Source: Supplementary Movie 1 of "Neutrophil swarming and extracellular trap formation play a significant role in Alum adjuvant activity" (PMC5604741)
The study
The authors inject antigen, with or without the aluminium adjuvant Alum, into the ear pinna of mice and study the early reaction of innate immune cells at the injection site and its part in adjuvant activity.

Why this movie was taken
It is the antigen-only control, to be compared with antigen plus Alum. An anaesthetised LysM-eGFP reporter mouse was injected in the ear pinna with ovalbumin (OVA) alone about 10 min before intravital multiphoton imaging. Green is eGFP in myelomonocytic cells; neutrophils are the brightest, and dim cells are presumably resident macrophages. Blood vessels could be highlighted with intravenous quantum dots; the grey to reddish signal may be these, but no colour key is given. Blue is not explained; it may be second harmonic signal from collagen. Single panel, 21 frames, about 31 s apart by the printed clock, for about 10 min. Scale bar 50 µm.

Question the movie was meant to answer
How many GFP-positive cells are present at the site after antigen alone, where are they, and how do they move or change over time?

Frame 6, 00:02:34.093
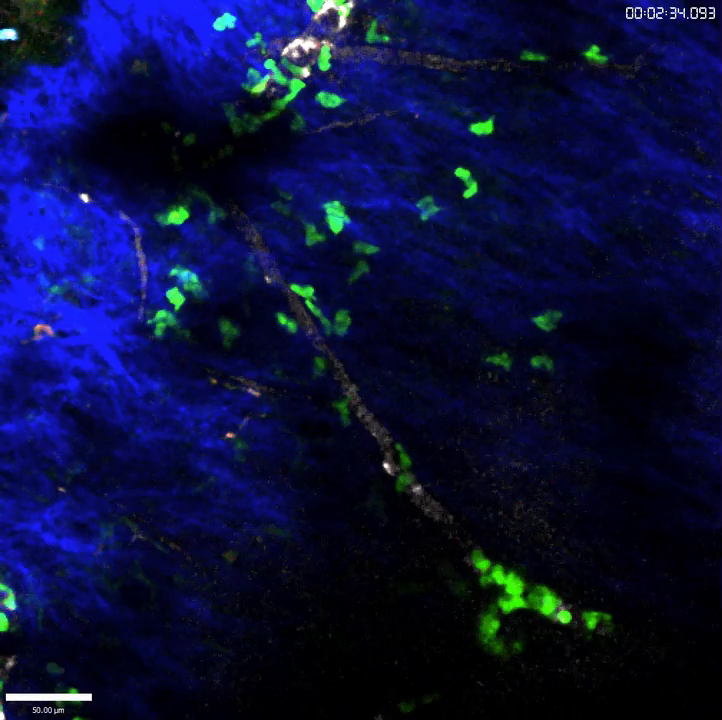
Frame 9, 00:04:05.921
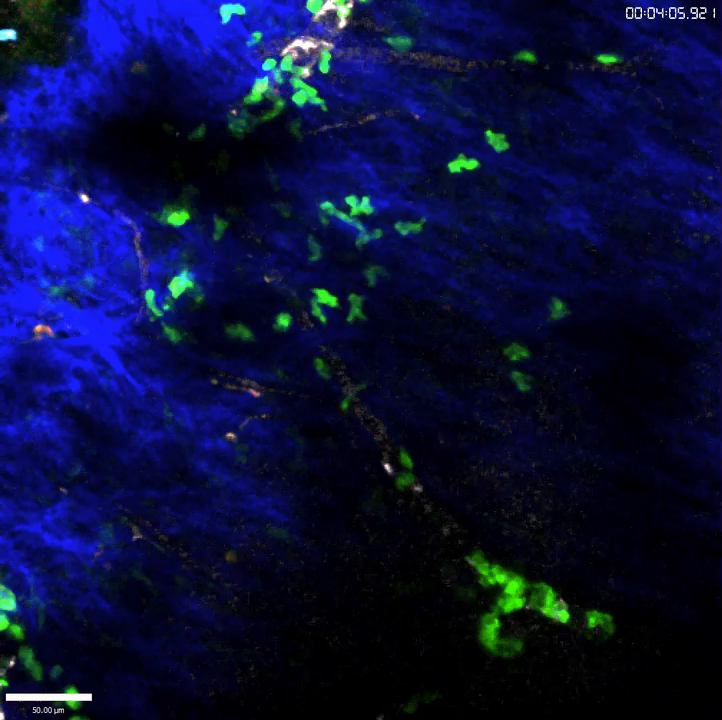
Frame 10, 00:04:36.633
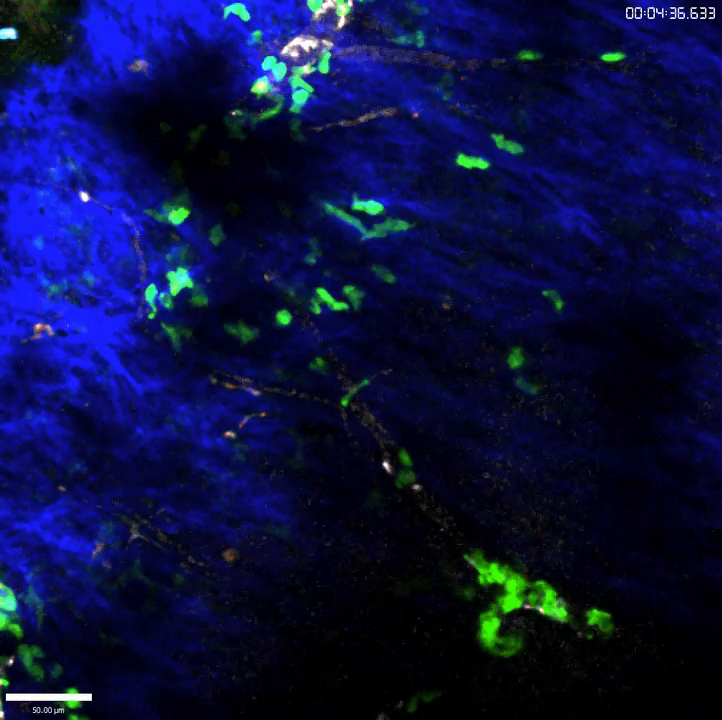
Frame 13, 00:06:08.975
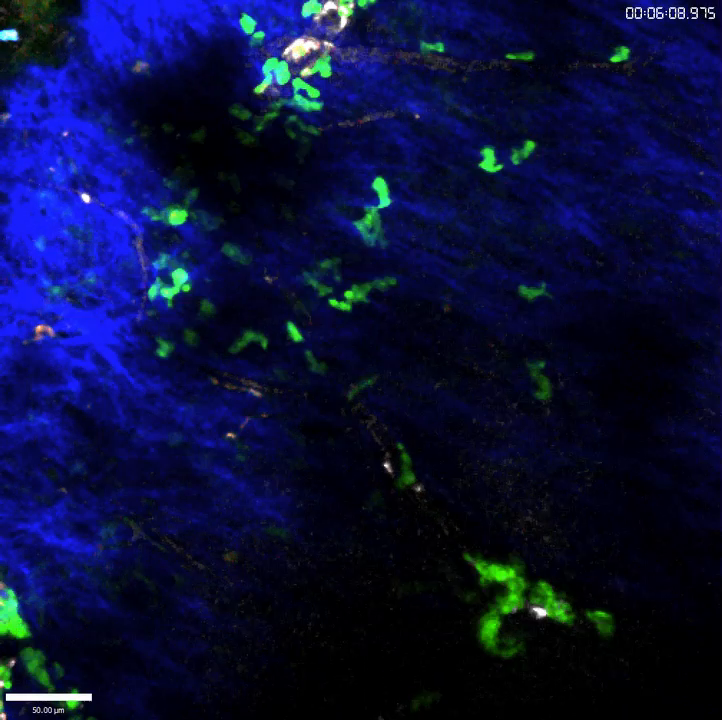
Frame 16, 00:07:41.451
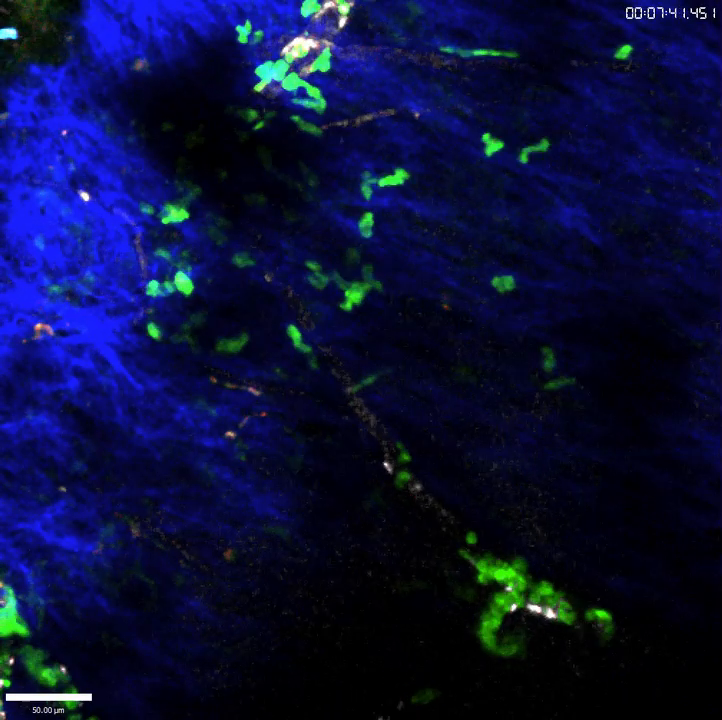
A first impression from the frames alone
Vessel tracer fades by segment, roughly at a branch junction, then partly returns. Seen: the presumed tracer fills the whole vessel in frames 1-4. It fades first and most completely above the side-branch junction (frames 7-9), while the segment below stays faintly filled. It is weakest around frames 11-14 and partly returns by frames 17-18. The left-hand vessel is still visible at the low point, so the fade is not tracer loss across the field. Inference: blood supply may have been re-routed, with the lower part fed by the branch. Transient arteriolar constriction, leukocyte plugging or injection pressure could each do this. The clump was present before, during and after the fade, so it is not a sufficient cause.

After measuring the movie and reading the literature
Small skin vessel briefly loses its blood tracer
In ear skin of one mouse given antigen alone, one very small vessel lost more than half of its fluorescent blood tracer within about a minute, stayed dim for about four minutes without visibly narrowing, and then partly refilled; a brief change in its blood flow or content is likely, but was not measured.

The first reader's central claim, a fade divided at a branch junction with the lower part fed by the branch, did not pass testing. A fade in this vessel did.

This is one event in one vessel of one mouse. An oblique vessel about 8 um wide keeps its presumed quantum-dot signal for six frames, drops at frames 7-8, is lowest at frames 11-14 and partly returns by frames 17-19, to 0.43 of its earlier level above the junction and 0.64 below. The lower part dips again at frame 20.

The upper part does not fade first. It stays relatively dimmer than the lower part in 7 of 7 frames from 8 to 14, but the position of the change wanders along the vessel, a smooth gradient fits as well as a step, and both parts lose the same absolute signal (20 and 23 grey levels). The side branches are close to the detection limit and do not brighten. Re-routing is therefore not supported.

Could it be optical? At the topmost end, yes: a spreading dark area removes the collagen signal too. Elsewhere collagen rises slightly as tracer collapses, and seven frames with similar collagen differ up to fourfold in tracer. But not all controls are clean. GFP cells attached to the vessel dim by 15% at the drop and correlate with the tracer after detrending (rho about 0.5); two bright spots on the vessel do so as well; and the left capillary also weakens, without returning. Part of the effect may be a depth change, which a flat movie cannot exclude.

No narrowing was found, although limits are wide at the lowest signal. This argues against constriction of this segment; ear arteriole vasomotion is also rare under anaesthesia (PMC4188025). The likeliest reading, about 55%, is a temporary change in plasma supply or red-cell packing. That is inference: flow, red cells and vessel type are untested.

A GFP cell reaches the junction before the drop and then lies along a branch to the end. Since tracer returns with the cell still there, it is not a sufficient cause.

The paper uses this movie only for neutrophil numbers, and Fig. 3A omits the vessel signal; Supplementary Fig. 1 has no vessel time course. None of 4 other movies shows a clear repeat, but none is a fair test. Slowed flow after intradermal VEGFA in ear skin is already known (PMC6048163). What remains is a single descriptive case of low interest.

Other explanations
Vessel sinking partly out of the imaged depth, or local axial movement: about 25%. For: attached GFP pair and spots partly follow the tracer, collagen jumps between levels, z steps were 2.5 um, width holds. Against: GFP pair loses 15% versus 57%, does not return with the tracer at f17-19 (0.74 against 0.78 at f11-14), spot 388 unaffected.
Tracer clearance, bleaching, display clipping or shadow: about 10% as main cause. A slow decline is real (top vessel 29 to 11, haze 7.4 to 3.1), black level is unknown, and shadow explains the top ~60 px; none gives the return.
Constriction of the imaged segment: about 5%; no narrowing seen, limits at trough are wide. Constriction out of view would fall under the best explanation.
Leukocyte plugging as main cause: about 5%. One GFP cell nears the junction at f2-6, stretches along the wall at f7 and lies along the right branch from f8-10 to f21. Tracer returns while it is still there; inside or outside the lumen is unresolved.
Injection pressure or swelling: untested, no pressure data; would fall under the best explanation if it slowed flow.

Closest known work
Nearest: PMC6048163 (opened, passages): two-photon imaging of anaesthetised mouse ear dermis with blood tracers; intradermal VEGFA, but not PBS, causes leakage; VEGFA lowers flow velocity in venules and more in capillaries, with dilation. Same: tissue, tracer, minutes-long flow change after injection. Differs: VEGFA, measured velocity; transient tracer loss was not seen in the passages read. What is left as new: only this one descriptive event.
PMC4188025 (opened, passages): ear arteriole vasomotion 71% in conscious mice, 14% (n = 7) anaesthetised; ~35 um vessels, faster rhythm.
PMC10495839 (opened, passages): capillary stalls in mouse cortex, mostly <8 s; longer ones suggested to involve adherent neutrophils. Differs in tissue and duration.
PMC10942987 (opened, passages): ~0.1 Hz vasomotion in brain arterioles, too fast for this event.
PMC4552763, PMC4065105 (abstracts only): uneven division of red cells and plasma at bifurcations, simulation and microchannel.
PMC3581585 (abstract only): imaging of immune cells and microvascular function in mouse ear dermis.

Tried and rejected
Step at the junction: break-point fit, frame bootstrap and linear alternative do not secure it; a circular-shift test did favour it (0 of 19 shifts as large), but two bins spoiled by a GFP cell inflate that test. Upper-first onset: rejected. Constriction by FWHM: not seen. Whole-field brightness as the full cause: rejected by equal-collagen frames, but an optical part remains. Side branch as substitute supply: signal too weak. Double-rail look below the junction at f10/f14: profiles too noisy, not used. Matching event in Movies 2-5: none clear. Literature searches found no report of this exact pattern.

